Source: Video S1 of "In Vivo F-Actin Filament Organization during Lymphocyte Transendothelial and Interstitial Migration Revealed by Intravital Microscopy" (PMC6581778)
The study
The authors set up high-resolution one-photon confocal imaging of the inguinal lymph node in living mice, to film lymphocytes and their F-actin around high endothelial venules (HEVs), the vessels through which lymphocytes enter the node from blood.

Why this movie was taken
It is part of the description of the imaging method, in a resting, non-inflamed node of a wild-type mouse. The only channel is an Alexa Fluor 647-labelled antibody to PECAM-1 (white), injected intravenously; it labels endothelial cell borders strongly and endothelial cell bodies faintly. Lymphocytes are unlabelled and so not directly visible. Single panel, captured at about 25X, one image per 40 s for about 60 min; a clock (h:min:s) and a scale bar (100 µm in the overview) are printed. The caption says the movie also zooms in, with cyan arrows added by the authors. Movie frames may repeat the same image.

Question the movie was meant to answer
Can individual endothelial cells and their borders be followed over time in a living lymph node, and does the endothelial labelling change locally during the hour, and if so where and for how long?

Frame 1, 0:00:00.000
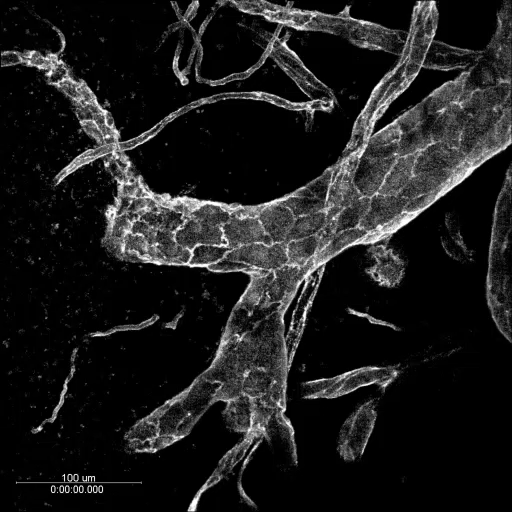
The endothelium here forms a branching venous tree inside a living, resting lymph node, and PECAM-1 antibody delivered through the blood outlines its cells. PECAM-1 is an adhesion molecule that binds its counterpart on the neighbouring cell, so it concentrates at junctions, with less on the rest of the cell surface. In lymph nodes generally, capillaries drain into high endothelial venules, where lymphocytes roll, arrest on the lumen and cross the wall, between or through endothelial cells, into the tissue. The movie asks whether single junctions can be followed for an hour while this wall presumably carries unlabelled traffic, and whether labelling changes locally.

At time zero the wall looks intact and continuous. The main venule, roughly 50–65 µm wide, is paved with polygonal cells about 20–30 µm across, joined along unbroken-looking borders in many places. Toward one end, the venule and its narrow tributary show a tighter, brighter mesh, perhaps smaller or taller cells typical of high endothelium. Capillaries under 10 µm wide run nearby, and isolated segments probably continue outside the imaged depth. Below the trunk, a ruffled, rounded patch on a faint stalk may be a side branch seen end-on. One frame cannot show whether any bright spot marks a crossing lymphocyte.

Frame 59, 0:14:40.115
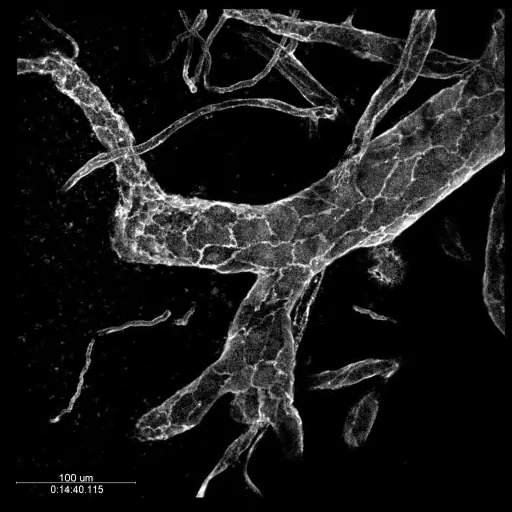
The endothelial wall holds its overall arrangement through these 15 minutes: cells of the main venule keep the same neighbours, and distinctive borders, such as the stepped junction near the bend, stay recognisable throughout. PECAM-1-rich contacts are therefore stable enough here for individual cells to be followed.

Against that paving, one junction does change. Beside the rounded cell at the lower fork, a PECAM-1-rimmed dark opening about 4 µm across shows from 2:46 to 4:02, becomes bright hooks around a smaller hole by 5:33 and a compact clump by 6:49, and dark spots flank the clump near 7:20 and again at 12:38–13:24. A lymphocyte parting the junction, followed by gathered membrane as it reseals, would produce this order of events, although the cell is unlabelled. A dark spot in a mid-trunk corner behaves differently: it is present at the start and stays, more like a fixed feature.

The narrow tributary gradually resolves into a clearer mosaic of small cells, and the thin vessel crossing the trunk fades only where it overlies it. Tissue drift in depth probably explains these slow changes, but hardly an opening that comes and goes within two minutes.

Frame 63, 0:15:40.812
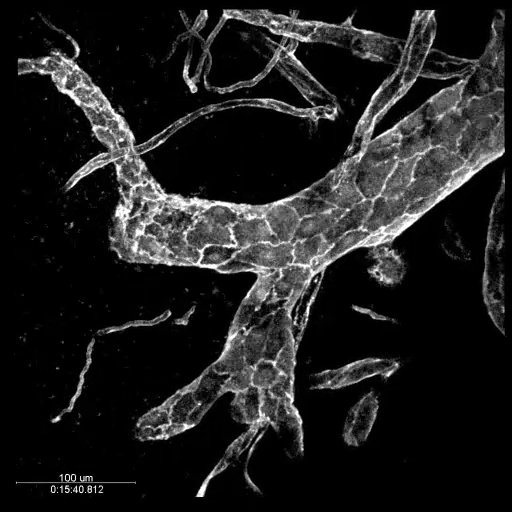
The endothelial wall keeps its junctional arrangement through this minute: the stepped border near the bend and the polygonal cells around the lower fork retain their neighbours and outlines. Cell bodies look brighter by the end, but they brighten across separate vessels together while image grain falls, so averaging or processing is more likely than new PECAM-1 reaching the cell surface.

One stable local feature stands out. Where the lower branch leaves the main venule, PECAM-1 outlines a small ring, roughly 8–10 µm across, beside the point where a narrow vessel meets the wall. The ring has been outlined in place since about 5:30, with a small bright point inside, so it did not open during this interval. In other lymph nodes T cells take about 1.5 minutes and B cells about 3 minutes to cross the endothelium (PMC9715433), so a ring lasting ten minutes is too long-lived for one ordinary passage. It is more probably the outline of a small endothelial cell or the mouth of the narrow vessel.

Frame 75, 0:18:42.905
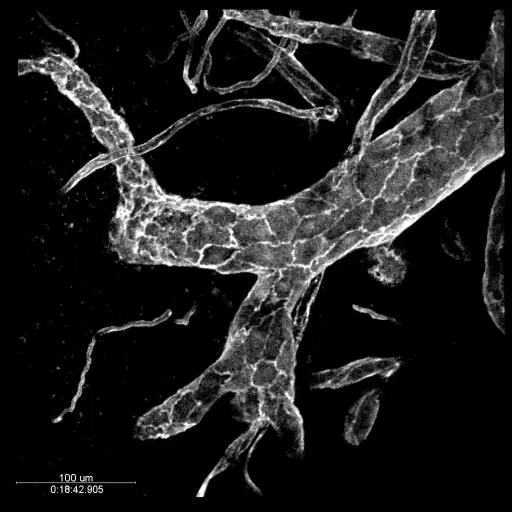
The venular endothelium opens and closes one small gap in these three minutes while its paving holds. Beside the rounded cell at the lower fork, a sharp dark hole about 3–4 µm across, rimmed by PECAM-1, shows at 17:27, is smaller at 17:57 and is gone by 18:42, leaving a bright border. It lies within about 6 µm of the openings seen there before, so the same stretch of junction has parted more than once. Successive lymphocytes using one exit would do this, and a duration of about a minute is in the range reported for T cells crossing this kind of wall (PMC9715433), but the passing cells are unlabelled. Neighbouring borders stay sharp, which makes a focal shift a poor explanation for the hole itself.

The stepped border near the bend and the ring of neighbours around the rounded cell remain recognisable, with no exchange of neighbours. The small ring where the lower branch leaves the trunk also keeps its place and outline, supporting a fixed feature over a crossing site. Around the branch neck, short border segments sharpen and soften without progressing in one direction, most likely from small focal shifts.

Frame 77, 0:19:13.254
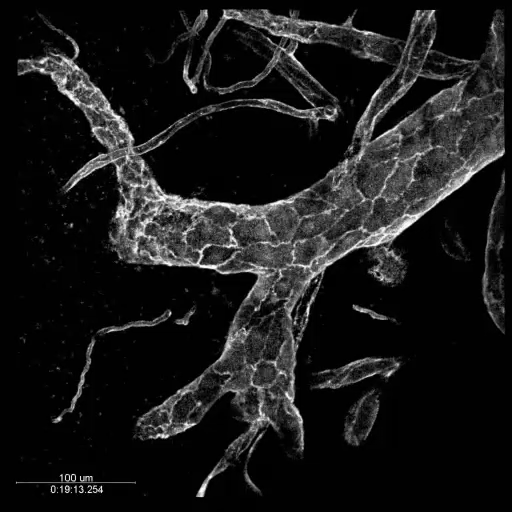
The venular endothelium does not visibly remodel in these 30 seconds. Cells along the trunk and around the lower fork keep their neighbours, and the stepped junction keeps its shape, as expected if PECAM-1 contacts turn over or rearrange more slowly than this. The interval is also shorter than the stated 40 s between images, so little independent biology can be read from it.

PECAM-1 signal drops at the end by about a fifth along borders and across cell bodies, in the trunk, tributary and separate capillaries together, while grain increases. A shared imaging or processing change explains this better than simultaneous antibody loss or PECAM-1 internalisation in every vessel.

The small ring at the branch junction keeps its position and approximate size and is still recognisable in the dimmer image. It has now been outlined for nearly fourteen minutes, which fits the border of a small endothelial cell or a vessel mouth and argues against a single lymphocyte crossing.

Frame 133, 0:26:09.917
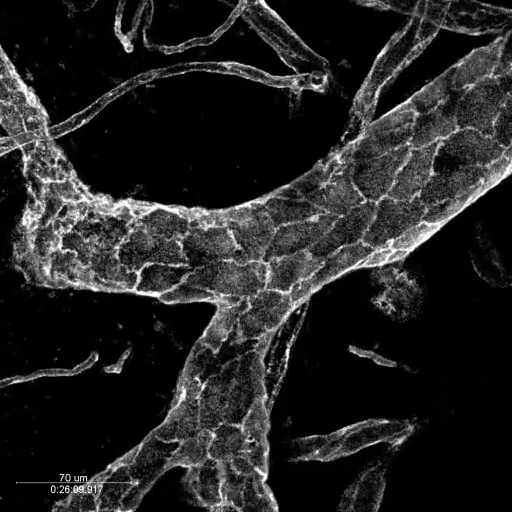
The venular endothelium keeps its overall paving for another seven minutes: cells around the stepped junction and lower fork retain their neighbours. The clock then holds at 26:09 while the view enlarges, so the apparent widening of the vessels is not dilation.

The junction beside the rounded cell at the lower fork opens again. PECAM-1 loops with dark centres form there by 25:17, and by 26:09 they enclose one or two dark spots, up to about 4–6 µm across. This is the stretch that opened and resealed before, so repeated passage of lymphocytes through one exit is now a better explanation than a chance fold, although no cell is seen and a small vessel mouth is not excluded. Near 22:00 a smaller dark spot, about 2 µm across, also appears on the bright border of the large rounded trunk cell and is gone in the next image; it may be a very brief parting.

The ring at the branch junction blurs near 21–23 minutes and is outlined again by 26:09, as a fixed structure would be. Border segments near the outer wall of the lower branch also brighten, and small rings and dark spots show in the tributary; these could reflect lymphocyte contacts or changing depth.

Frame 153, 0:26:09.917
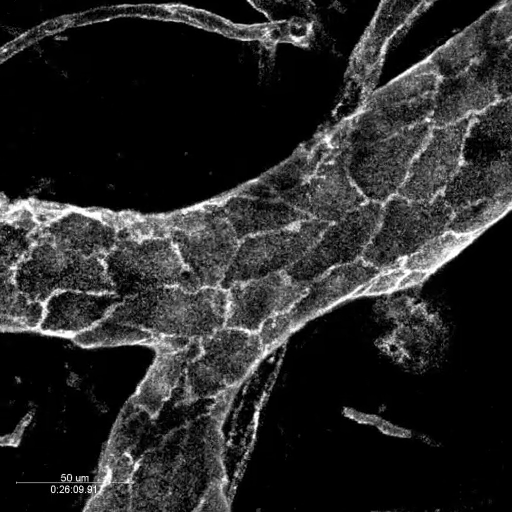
No biological time passes here: the clock stays at 26:09 while the view closes in on the main venule, so the endothelium has not moved, widened or remodelled. The lower fork leaves the view, so the persistence of its dark spot cannot be tested.

The enlargement shows the same moment more clearly. Long, continuous PECAM-1 borders join the large cells of the trunk, whereas short, ragged, bright segments crowd the wall where a narrow vessel meets it. Those could be small or overlapping cells at the vessel's mouth, or contacts being reworked by lymphocytes.

A round dark spot, roughly 4 µm across with a faint rim, lies at the end of a short bright border in mid-trunk. The overview shows a dark spot in that corner from the start, in nearly the same place in most images. A lymphocyte usually crosses within minutes, so this one is more probably a lasting feature of the wall, such as a small vessel mouth, a pore or a fold, than a junction caught in the act of opening.

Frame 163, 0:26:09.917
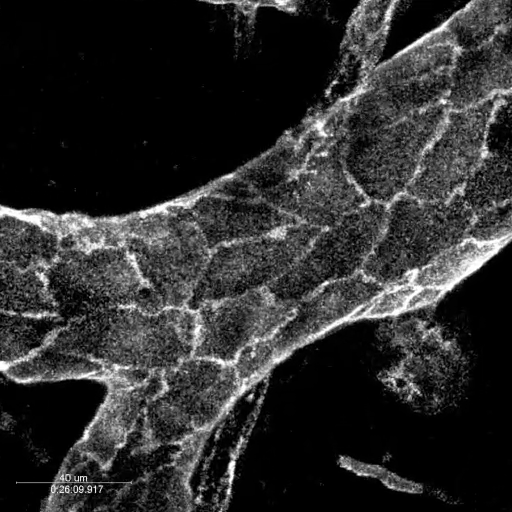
The endothelium has no time to act here: the clock is still at 26:09 and the view only closes in further, so no junction has opened, closed or moved.

The magnified wall does refine where the mid-trunk dark spot lies. It sits at the end of a strongly PECAM-1-labelled border, just short of where that border should meet a crossing junction, so it may occupy a corner shared by several endothelial cells. In other endothelia, migrating leukocytes favour such multicellular corners, but a spot that has already lasted some 26 minutes cannot mark one passage. A permanently loose corner, a small vessel mouth or a fold would each fit; whether lymphocytes also use it cannot be told without labelling them.

The trunk's larger cells measure nearer 30–40 µm along their long axis, somewhat more than first estimated. Narrow outlines along its lower edge are probably cells seen obliquely as the wall curves away.

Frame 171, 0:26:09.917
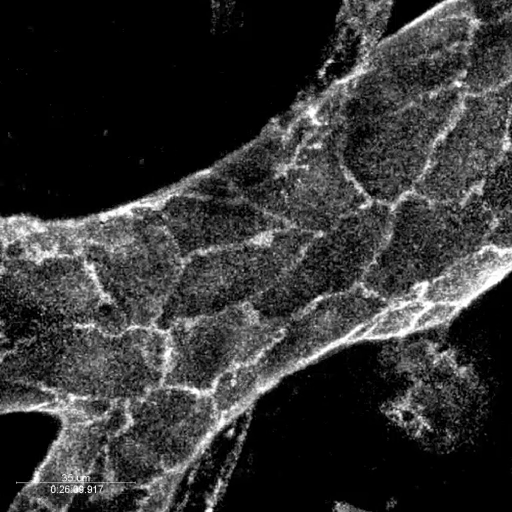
The endothelium is still held at 26:09 while the view closes in slightly, so no junction or spot has changed.

The closer view adds detail around the mid-trunk dark spot. Just beyond it, the neighbouring PECAM-1 border dips in a shallow curve, so spot and curve together bound a faintly rounded area about 8 µm across. That is close to the size of a lymphocyte, but both the spot and the dip were already there in the overview minutes earlier, so they look like a standing shape of this corner rather than a cell in transit. Endothelial borders are often naturally wavy.

Nearby, one short junction has a lens-shaped labelled patch along one side, roughly 7 by 10 µm. Two endothelial cells probably overlap there, exposing a broad PECAM-1-bearing contact nearly face-on; a lymphocyte lodged at the junction is an alternative. This site needs the clock to resume: overlap should persist, whereas a passage should resolve.

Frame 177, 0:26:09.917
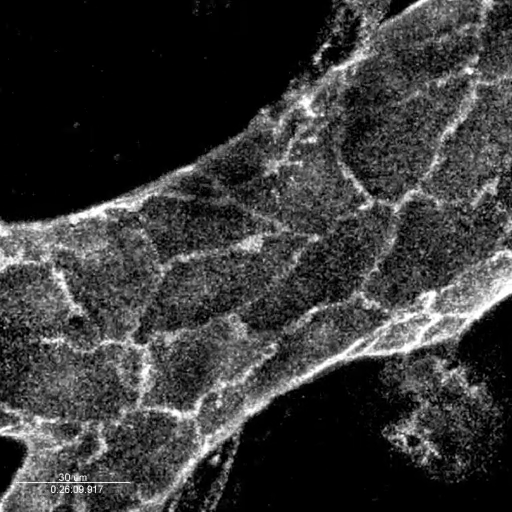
The endothelium is still at 26:09: only the magnification changes, so the junctions have had no time to remodel and the spreading borders are not cell movement. The dark mid-trunk spot, its curved neighbouring border and the lens-shaped PECAM-1 patch all keep their relative shapes. The first two were already present in the overview; how long the patch lasts is still open.

The closer view shows how unevenly PECAM-1 is spread along a single cell's edge. One large cell in the upper trunk, roughly 35 µm long, has strong borders on two sides, but the border facing the ragged cluster of short segments fades along its length. That contact may tilt out of the focal plane or carry less PECAM-1, so a faint stretch need not be an open junction. On a neighbouring border, a compact bright patch about 4–5 µm across probably marks overlapping membranes, though a lymphocyte contact is possible. These borders give a baseline for local changes once time resumes.

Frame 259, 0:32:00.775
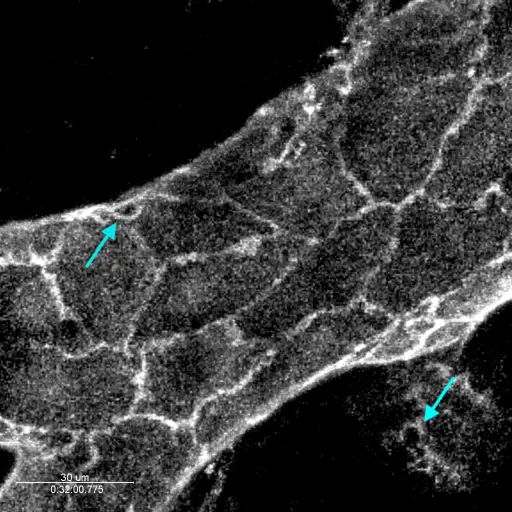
The endothelium now shows local PECAM-1 changes against stable paving: the trunk cells keep their neighbours for nearly six minutes. At the upper edge of the venule, a flattened loop appears by 31:34 and widens by 32:00 into a labelled ring, about 7 by 4 µm, with a dark centre, next to an arrow added by the authors. A lymphocyte passing through would probably displace the junction into such a rim, but the cell is invisible and the tilted wall could bring a fold into view. The second arrow marks a ring in the ruffled patch that was discernible from the start of the recording and fades and returns, so it has no visible onset here.

Beside the narrow vessel's entry, an unmarked loop of similar kind shows around 31–32 minutes, and a dark gap in the ragged cluster nearby is clear near 29:36 and 32:14, so this corner of the wall is also active.

The lens-shaped patch is still there at 27:37 but shrinks by about 28:20, leaving a narrow border. This weakens the earlier idea of stable overlap and suits a brief contact or remodelling, though depth shift is possible. The mid-trunk dark spot stays in place beside its curved border, favouring a fixed feature. The compact bright patch also persists, consistent with overlap.

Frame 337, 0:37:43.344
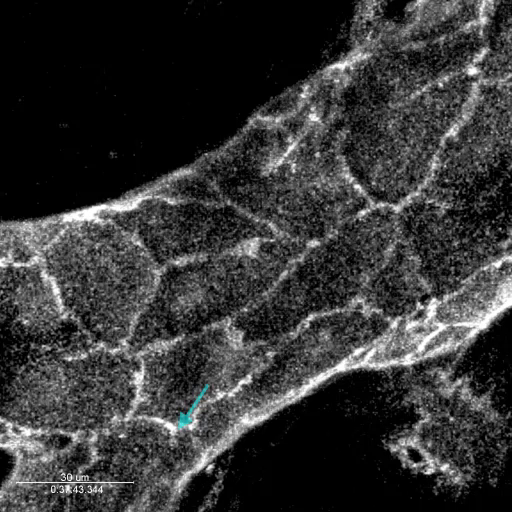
The endothelium closes one local opening while the paving around it stays put. The PECAM-1 ring at the upper edge still has a dark centre near 33 minutes, condenses into a compact bright clump by about 34, and by 35 only a smooth border remains. It was open for roughly 2–3 minutes, so a lymphocyte crossing followed by resealing now fits better than a fixed pore, although the cell is unseen and the wall there is tilted.

Near the lower wall, a curved border about 10 µm long appears by 36:15 inside what looked like one large cell. At its foot, beside bright puncta marked by an arrow, lies a dark gap about 2–3 µm across, seen again at 37:35 while the curve straightens and fades. A lymphocyte displacing the membrane would leave both the gap and the bowed border; a neighbouring cell's edge coming into focus would not readily make the gap. At another arrow near the narrow vessel's entry, a small loop with a dark centre shows at 36:55 and is a plain border by 37:35.

The mid-trunk spot keeps its place through these minutes although its rim varies, which supports a fixed feature. The ring in the ruffled patch persists with a brighter rim. At the newest arrow, on the neck of the lower branch, only an intact border is visible so far.

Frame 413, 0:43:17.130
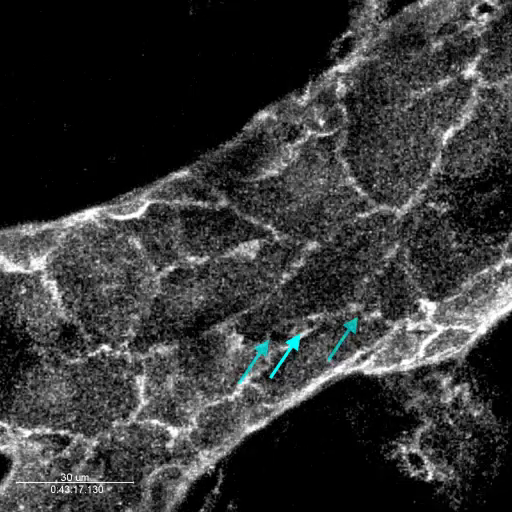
The endothelium opens and reseals its junctions at several separate sites while most cells keep their neighbours, the pattern expected if lymphocytes are crossing between them. On the neck of the lower branch, where the newest arrow pointed, a dark opening about 4 µm across forms by 38:40, persists at 39:33 and has collapsed into bright, gathered PECAM-1 by 40:13.

The upper-wall site that resealed before 35 minutes opens again. A loop shows there at 40:13, a dark hole about 2–4 µm across follows at 40:52–41:32, within about 1 µm of the earlier ring, and it has narrowed into small loops by 42:11. The lower-wall gap beside the curved border also returns, at 41:32–42:11, then collapses into a bright clump. A new gap in the lower trunk's long junction appears by 41:27 and lengthens to about 6 µm, its edges parting like a lens. All have closed by 43:17, so each lasted roughly 1–3 minutes. In other lymph nodes several T cells cross the endothelium in turn at one site (PMC9715433), so repeated use of an exit is a reasonable guess.

Nearby borders stay sharp while these gaps open, so focal drift alone is unlikely, although the passing cells remain unseen. The ring in the ruffled patch persists, unlike these brief openings.

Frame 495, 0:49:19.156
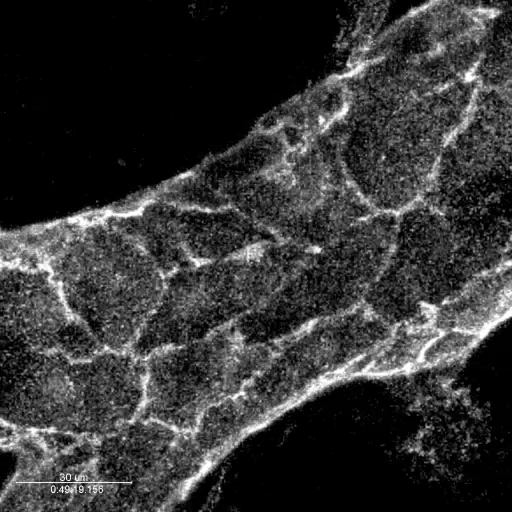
The endothelium keeps opening and resealing small gaps, with activity shifting to new junctions while the paving holds. In the lower trunk's long junction, a dark-centred loop shows at its inner end near 44:10 and another farther along by 44:54; both are gone by 45:33. At 46:13, PECAM-1-rimmed openings about 3–4 µm wide show at the upper wall, some 9 µm from the earlier site, and far along the trunk. The first has shrunk to wavy loops by 46:52; the second is still dark then and leaves a bright clump by 47:32.

Inside the large rounded trunk cell, away from its border, a PECAM-1 arc appears at 44:10 and shifts about 6–7 µm toward the cell's lower corner by 45:33, then fades. That pace, near 5 µm per minute, resembles T cells crawling between the endothelium and its outer sheath in other lymph nodes (5.3 ± 1.7 µm per minute; PMC9715433). A lymphocyte pressing on the membrane is a good guess, though none is visible.

Near the narrow vessel's entry, a rounded outline about 8–9 µm across is clear from 44:10 to 45:33, a loop beside the vessel shows at 47:32, and a 3 µm gap stays open in the ragged cluster from about 46 minutes. The ring in the ruffled patch breaks up after 44:10; depth shift could hide it.

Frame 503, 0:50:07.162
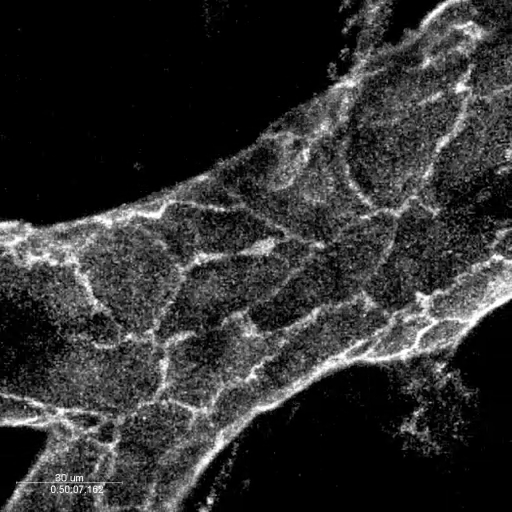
The endothelium reshapes its junctions mainly near the narrow vessel's entry, while the large trunk cells keep their neighbours. Two small PECAM-1-rimmed loops are present there at 49:19, the clearer one around a gap of about 3 µm that has been open since about 46 minutes, in the ragged cluster just inside the wall. By 50:01 their dark centres have shrunk or gone, and a larger U-shaped outline, roughly 8 by 12 µm, borders the area just inside the wall. Lymphocytes leaving the gaps while another pushes the membrane aside would produce this, but none is visible and the wall is tilted here.

In mid-trunk, a short spur beside the compact bright patch disappears, leaving one continuous border, while the patch itself persists. Because a diagonal junction nearby and borders where the lower branch leaves the trunk sharpen in the same step, a small depth shift probably contributes. The slight widening of view is not vessel shrinkage. Whether the U-shaped outline closes within minutes will separate a passage from a fold.

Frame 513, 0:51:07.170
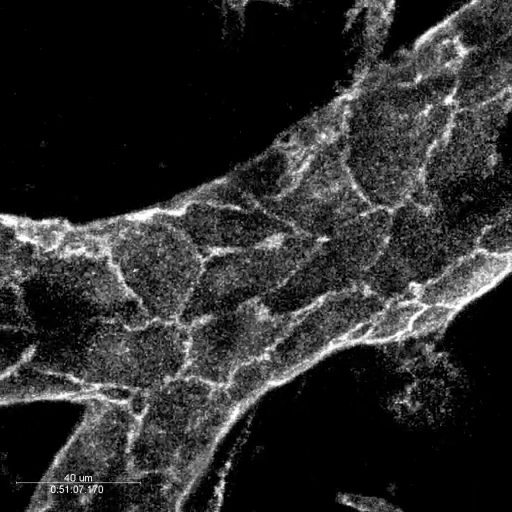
The endothelium keeps reworking its contacts near the narrow vessel's entry, while the large trunk cells hold their neighbours. The U-shaped PECAM-1 outline does not last: in a single step near 50:30 it gives way to a short, ragged diagonal strand bordering a dark area. That is under a minute after it appeared, which favours brief membrane displacement, perhaps by a lymphocyte, over a fixed fold. On this tilted wall a depth shift could also do it.

The mid-trunk dark spot, in the corner between junctions, does not close. Its size varies between about 5 and 7 µm from image to image without a trend, and it has stayed in the same corner since the recording began, so it is probably a lasting feature of the wall. Two dark, PECAM-1-rimmed openings, about 4–7 µm long, lie where the lower branch leaves the trunk. The oval one has been visible there in most images since before 20 minutes, so it too is long-lived; the elongated one beside it is still open. The compact bright patch also persists. The smaller-looking vessels reflect the widening view, not constriction.

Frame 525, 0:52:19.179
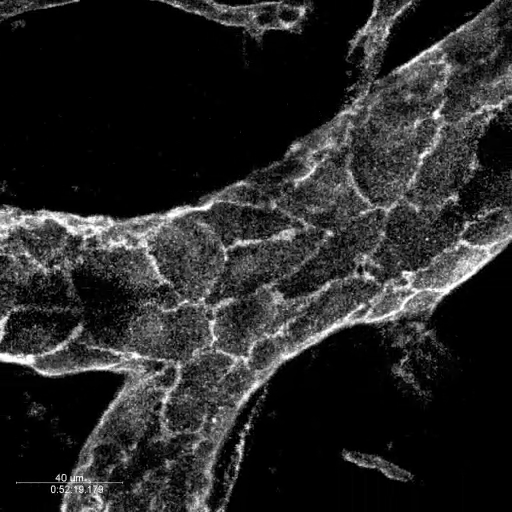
The endothelium closes one gap where the lower branch leaves the trunk while opening others along the trunk, and the large cells keep their neighbours. The elongated opening at the branch root narrows near 51:19 and is reduced to a thin PECAM-1 line with at most a small dark remnant. The oval beside it stays open at about 5 µm, as it has for most of the recording, so it behaves as a fixed feature while the junction next to it reseals.

At the inner end of the lower trunk's long junction, a small dark spot about 2 µm across shows by 51:19. By 51:55 it has become a ragged cluster of PECAM-1-rimmed loops, each about 2–4 µm across, still present at 52:19. This is within about 1 µm of the loop that opened near 44:10, so the same corner has parted a second time, perhaps for another lymphocyte.

The mid-trunk spot keeps its corner, unchanged within the scatter of earlier images. Near the narrow vessel's entry, the ragged strand simplifies to a short border. A depth shift may contribute, but one opening at the branch root persists while its neighbour closes.

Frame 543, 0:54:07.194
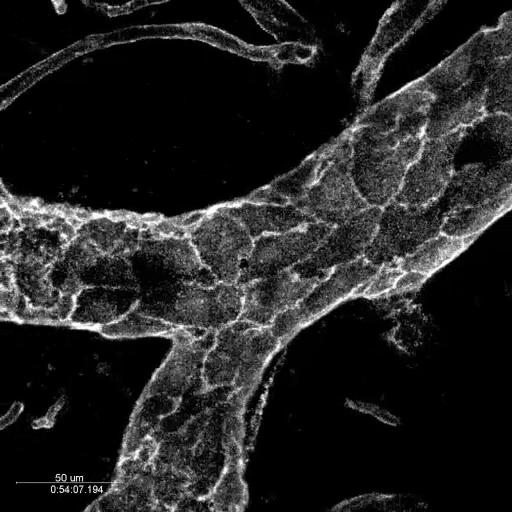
The endothelium clears one cluster of openings and forms others, while the large trunk cells keep their neighbours. The ragged loops at the inner end of the lower trunk's long junction are gone by 52:31, leaving a bright clump and then a simple PECAM-1 border, so that contact resealed within about two minutes.

On the neck of the lower branch, a dark opening about 3 µm across shows at 53:13 and is gone by 53:55, within about 1 µm of the opening seen there at 39 minutes. On the border of the large rounded trunk cell, a rimmed gap starts at 53:13 and by 53:55 is a sharp dark spot about 4 µm across, where none was evident at 52:19. Lymphocytes parting these junctions would explain both, and the first case again suggests that an exit can be reused, although no cell is visible.

The mid-trunk corner spot is still open, as it has been since the start, which is far longer than any of these events and fits a fixed feature. The compact bright patch also persists, consistent with overlapping membranes. Sharper strands inside the large upper cell suggest some depth shift, but they do not account for gaps that form at single points on otherwise steady borders.

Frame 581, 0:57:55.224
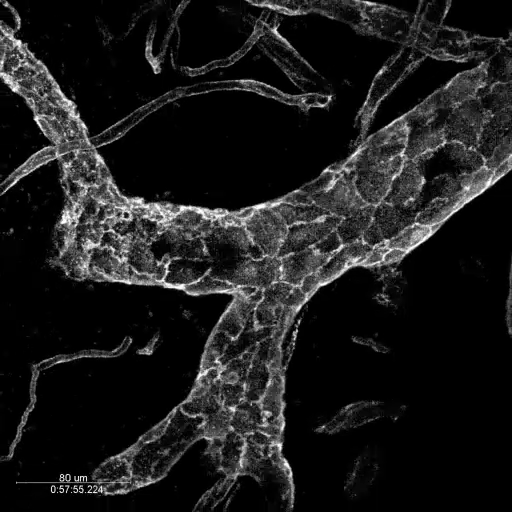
The endothelium ends this stretch with its paving intact and small openings still changing. The dark spot on the large rounded trunk cell's border is smaller at 54:31, and by 55:13 a compact bright PECAM-1 clump replaces it, fading by about 57:55. The gap therefore lasted about two minutes, and the clump is probably junctional membrane gathered as the contact resealed.

Back in view, the border of the rounded cell at the lower fork shows small dark openings about 4–5 µm across at 55:55–56:31, with a bright clump left by 57:13. In the dense mosaic of small cells near the tributary, a PECAM-1-rimmed hole of similar size becomes clear at 55:13–55:31, is less distinct at 56:01 and is sharp again at 57:55, at the same distance from the stepped border. A slow lymphocyte crossing, repeated use of one exit site or a fixed fold passing through focus could each explain this; the lymphocytes remain unseen.

The much larger dark areas in the trunk probably mark wall that has drifted outside the imaged depth, not openings. The apparent shrinkage is zooming out, not constriction.

